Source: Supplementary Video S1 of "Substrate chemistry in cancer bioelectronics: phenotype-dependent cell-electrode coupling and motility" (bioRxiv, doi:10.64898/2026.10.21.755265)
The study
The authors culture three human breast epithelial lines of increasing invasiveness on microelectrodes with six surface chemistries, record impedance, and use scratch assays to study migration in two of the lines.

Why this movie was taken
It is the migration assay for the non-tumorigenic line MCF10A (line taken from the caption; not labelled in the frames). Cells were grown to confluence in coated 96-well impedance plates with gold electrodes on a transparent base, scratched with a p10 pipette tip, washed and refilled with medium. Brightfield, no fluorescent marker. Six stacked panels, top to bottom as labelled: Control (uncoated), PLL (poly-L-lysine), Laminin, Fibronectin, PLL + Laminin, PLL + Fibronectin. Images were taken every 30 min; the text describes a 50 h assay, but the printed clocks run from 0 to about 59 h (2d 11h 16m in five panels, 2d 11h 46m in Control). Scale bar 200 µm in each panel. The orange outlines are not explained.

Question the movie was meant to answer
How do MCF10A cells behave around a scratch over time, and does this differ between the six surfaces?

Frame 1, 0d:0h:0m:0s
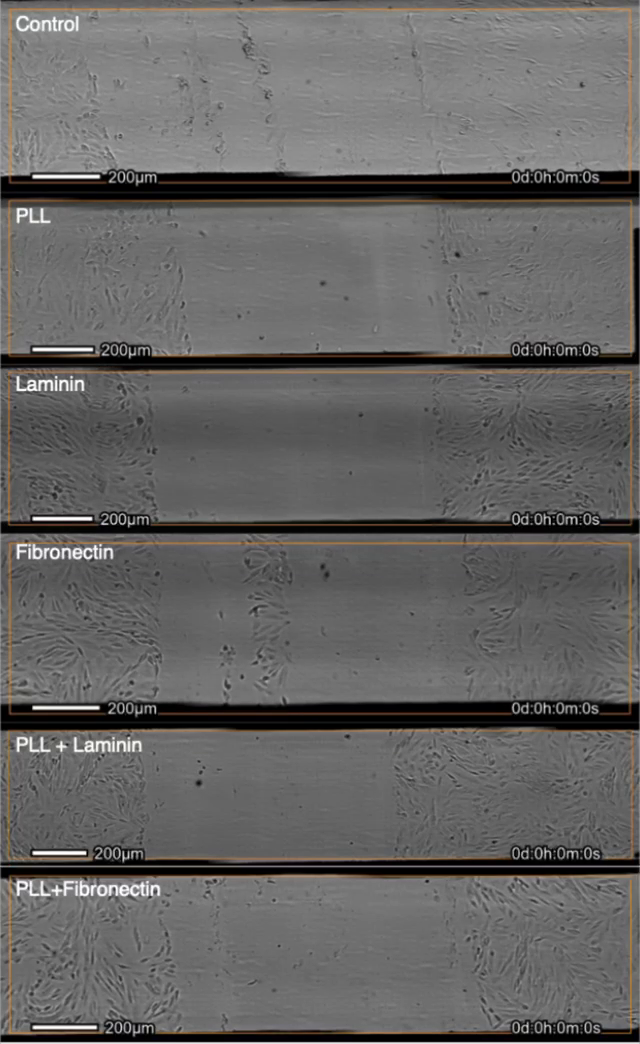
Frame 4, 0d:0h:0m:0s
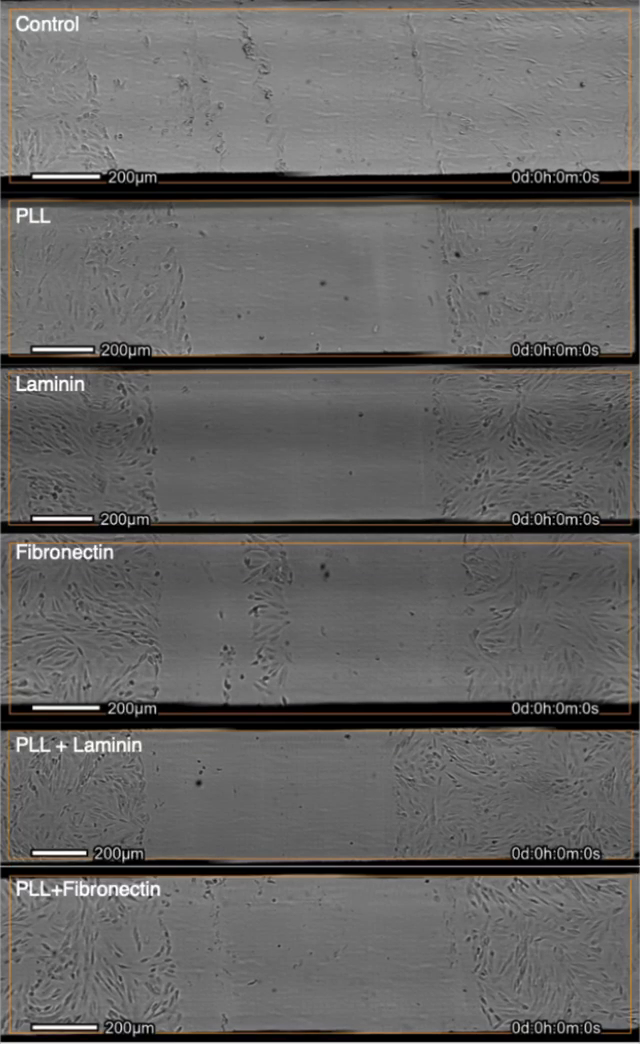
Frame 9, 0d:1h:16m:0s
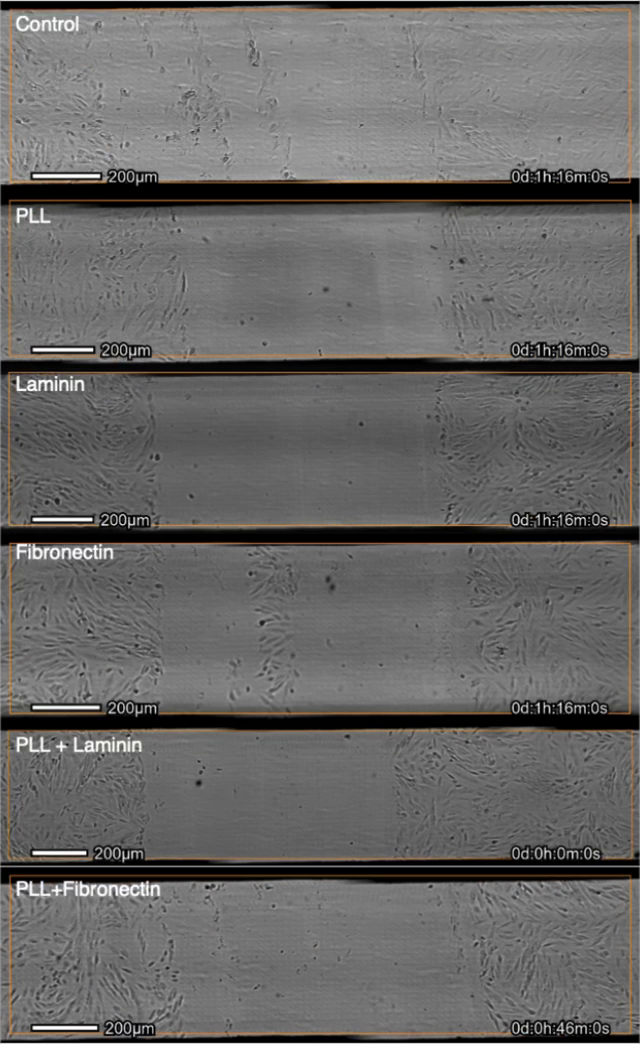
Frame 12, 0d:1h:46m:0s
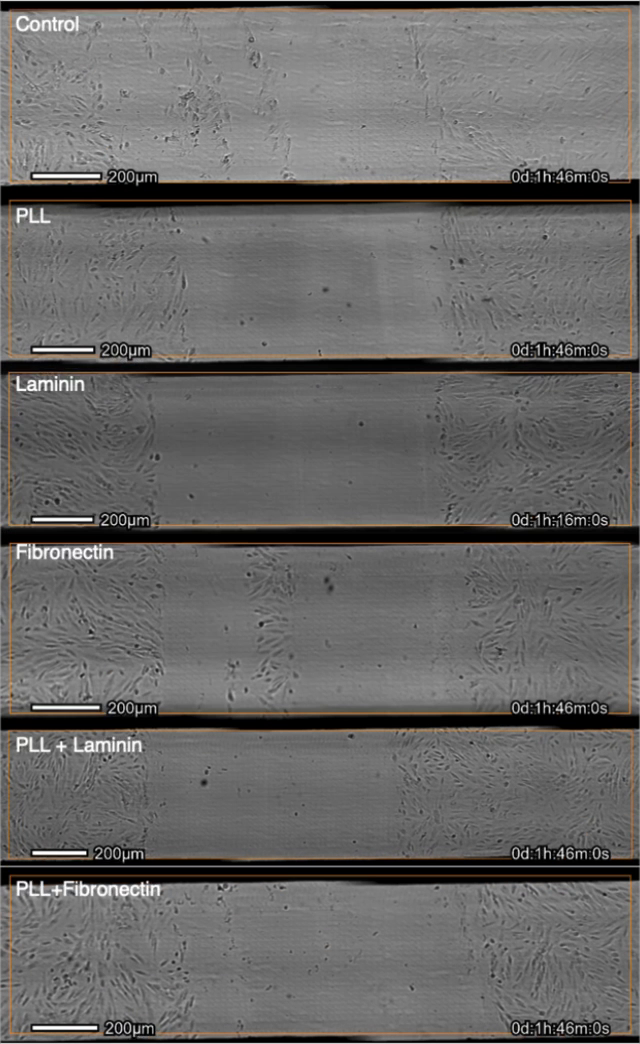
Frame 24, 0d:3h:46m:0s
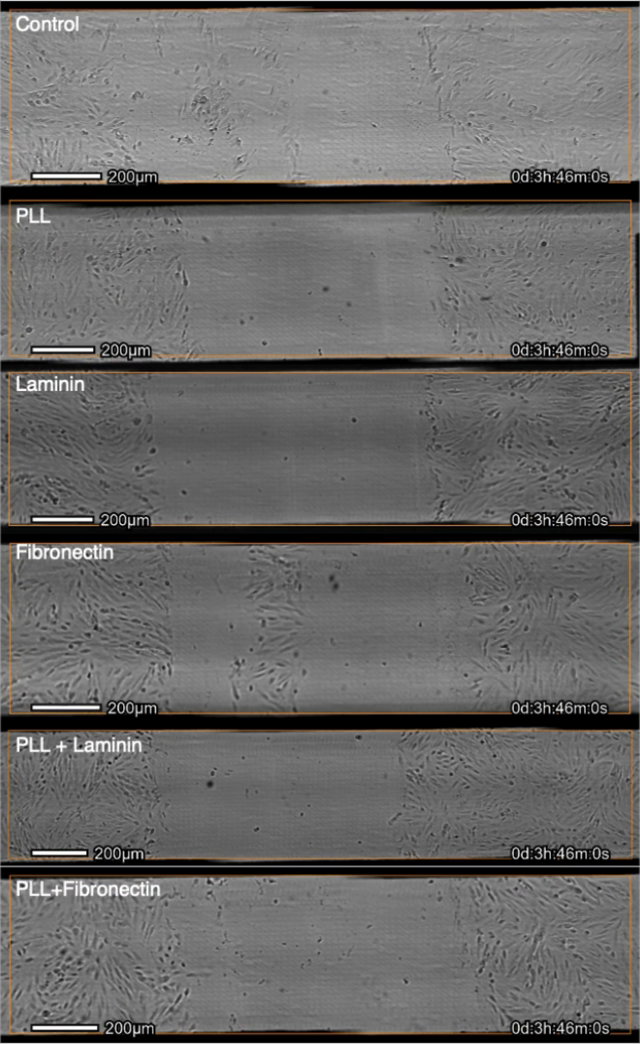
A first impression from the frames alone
Cells captioned as non-tumorigenic MCF10A look and migrate like a mesenchymal line. Frames: cells are spindle-shaped, lie in swirling streams from 0 h, and from about 15 h enter the gap mostly as separate tapered cells rather than as a continuous front, in every well including the uncoated one. Established knowledge: confluent MCF10A is usually cobblestone and closes wounds as a cohesive sheet, while MDA-MB-231 is described as fibroblastic. Inference: swapped captions or files, a line mix-up, or MCF10A that have undergone EMT. My earlier summary noted the opposite mismatch in the companion movie, which favours a swap, but that movie is not among these frames. A swap would invert which line each surface comparison describes.

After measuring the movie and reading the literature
Cells labelled MCF10A are spindle-shaped, not cobblestone
In the scratch movie captioned as the normal-like breast line MCF10A the cells are more elongated in all six wells than in the companion movie captioned as the invasive line MDA-MB-231, which looks like a packed sheet, the reverse of what the names predict; whether the labels or the cells are at fault is untested.

The cause of what follows is untested: no authentication or marker data exist for these wells, and the migration-mode tests came out mixed. What stands is a difference in shape.

MCF10A is expected to form a cobblestone layer and MDA-MB-231 to be spindle-shaped, and the paper uses that contrast. In the movie captioned MCF10A, cells are elongated and, where inspected closely, lie in curved streams from the first frame. The movie captioned MDA-MB-231 shows a packed layer without streams, folded at the cut edge in two of six wells. Median aspect ratio of dark flank objects is higher in the MCF10A movie in 6 of 6 coating pairs at 0 h (2.11-2.79 against 1.37-2.02) and in 18 of 18 later pairs.

"Mostly single-cell crossing" is not confirmed. Separate cells are visible in the three S1 wells inspected closely. At 10 h more gap area is detached in 6 of 6 pairs, but S2 is then nearly closed; near 40% coverage the excess holds in 3 of 6, reverses in 1 and is undecided in 2. Velocity correlation favours S2 in 4 of 6 pairs and S1 in 2. Coherence fails its empty-gap control.

Two readings remain close. An identity or labelling error (about 50%) fits the shapes and published MDA-MB-231 wound movies. It must lie at plate or stock level, because Fig. 5b has the features of S2. Genuine but less epithelial MCF10A beside overgrown MDA-MB-231 (about 45%) fits the faster closure of S2 in 6 of 6 pairs, the Fig. 2 images by eye, the impedance ranking, a medium listed without cholera toxin, known stock drift, and the mesh of tapered cells late in S2.

The paper does not mention the mismatch. It infers collective MCF10A migration from curve form and track spread, and Fig. 5e proposes a junction-rich sheet on fibronectin, where this movie shows spindle cells. A keyword search found no authentication. The finding covers six wells per caption, one per coating, in one preprint. It is a reason to request STR profiles and E-cadherin/vimentin stains, not evidence of which line is which.

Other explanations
(1) Genuine MCF10A in a less epithelial state, and genuine overgrown MDA-MB-231 in S2: about 45%. For: closure speed, Fig. 2 and impedance fit the labels; the listed MCF10A medium has no cholera toxin (that it favours epithelial form is recalled, not tested); MCF10A stocks drift (PMC3519734); from about 40 h S2 opens into a mesh with tapered cells. Against: streams are present at 0 h in S1, and S2 looks cohesive at 0 h with a folded edge in 2 of 6 wells.
(2) Seeding density alone: S2 looks denser (not counted) and crowding shortens cells. Explains part of the difference; included in (1).
(3) Coating- or wound-induced EMT: under 5%. Elongation is present at 0 h, and in the uncoated well.
(4) Display or scan-stripe artefact: under 2% for shape. Stripes do spoil coherence, but spindle cells at many angles are visible directly.
(5) S2 is MDA-MB-468, or S1 holds a fibroblast-like contaminant: part of the 15% above; not testable here.

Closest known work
Nearest: PMC3935829 (opened at relevant passages). Control MDA-MB-231 close a gap with cell-cell detachment and random individual movement; myoferlin-depleted cells close as a sheet. Same: the two appearances. Differs: here the looser one is captioned MCF10A and the sheet-like one MDA-MB-231, without genetic change. Left as new: only this label-phenotype mismatch in one preprint, cause unknown.
PMC3519734 (opened at relevant passages): two genetically indistinguishable MCF10A stocks diverged through long culture. Differs: spindle structures needed SATB1 overexpression and were in 3D; unmodified MCF10A-1 formed typical acini.
PMC12203836 (opened by keyword): holographic comparison of both lines; the passages returned had no confluent scratch morphology.
PMC5577993, PMC5569970, PMC4131020, PMC10178283 (abstracts only): conditioned medium, GRAF1 loss, E-cadherin loss, and EGF or high glucose studied as causes of MCF10A shape change or EMT.

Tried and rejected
Coherence as proof of streaming: rejected, the empty gap scores as high; texture energy rises well above the gap in S1 Lam, P+L and P+F (10.6-13.7 against 0.5-1.1) but only 2-3 fold in Ctrl, PLL and FN. Velocity correlation as a test of collectivity: 4 of 6 for, 2 of 6 against at 24 px, and almost no motion recovered in S1 PLL (0.3 px/h). Detached fraction at equal clock time: biased, since S2 is nearly closed; at matched coverage 3 of 6 for, 1 against, 2 undecided. Rebuilding Fig. 5a from S1: partial only (control 59% covered at 50 h against about 90% plotted; weak contrast, shading, misplaced gap box). Video-file swap alone: rejected as very unlikely.

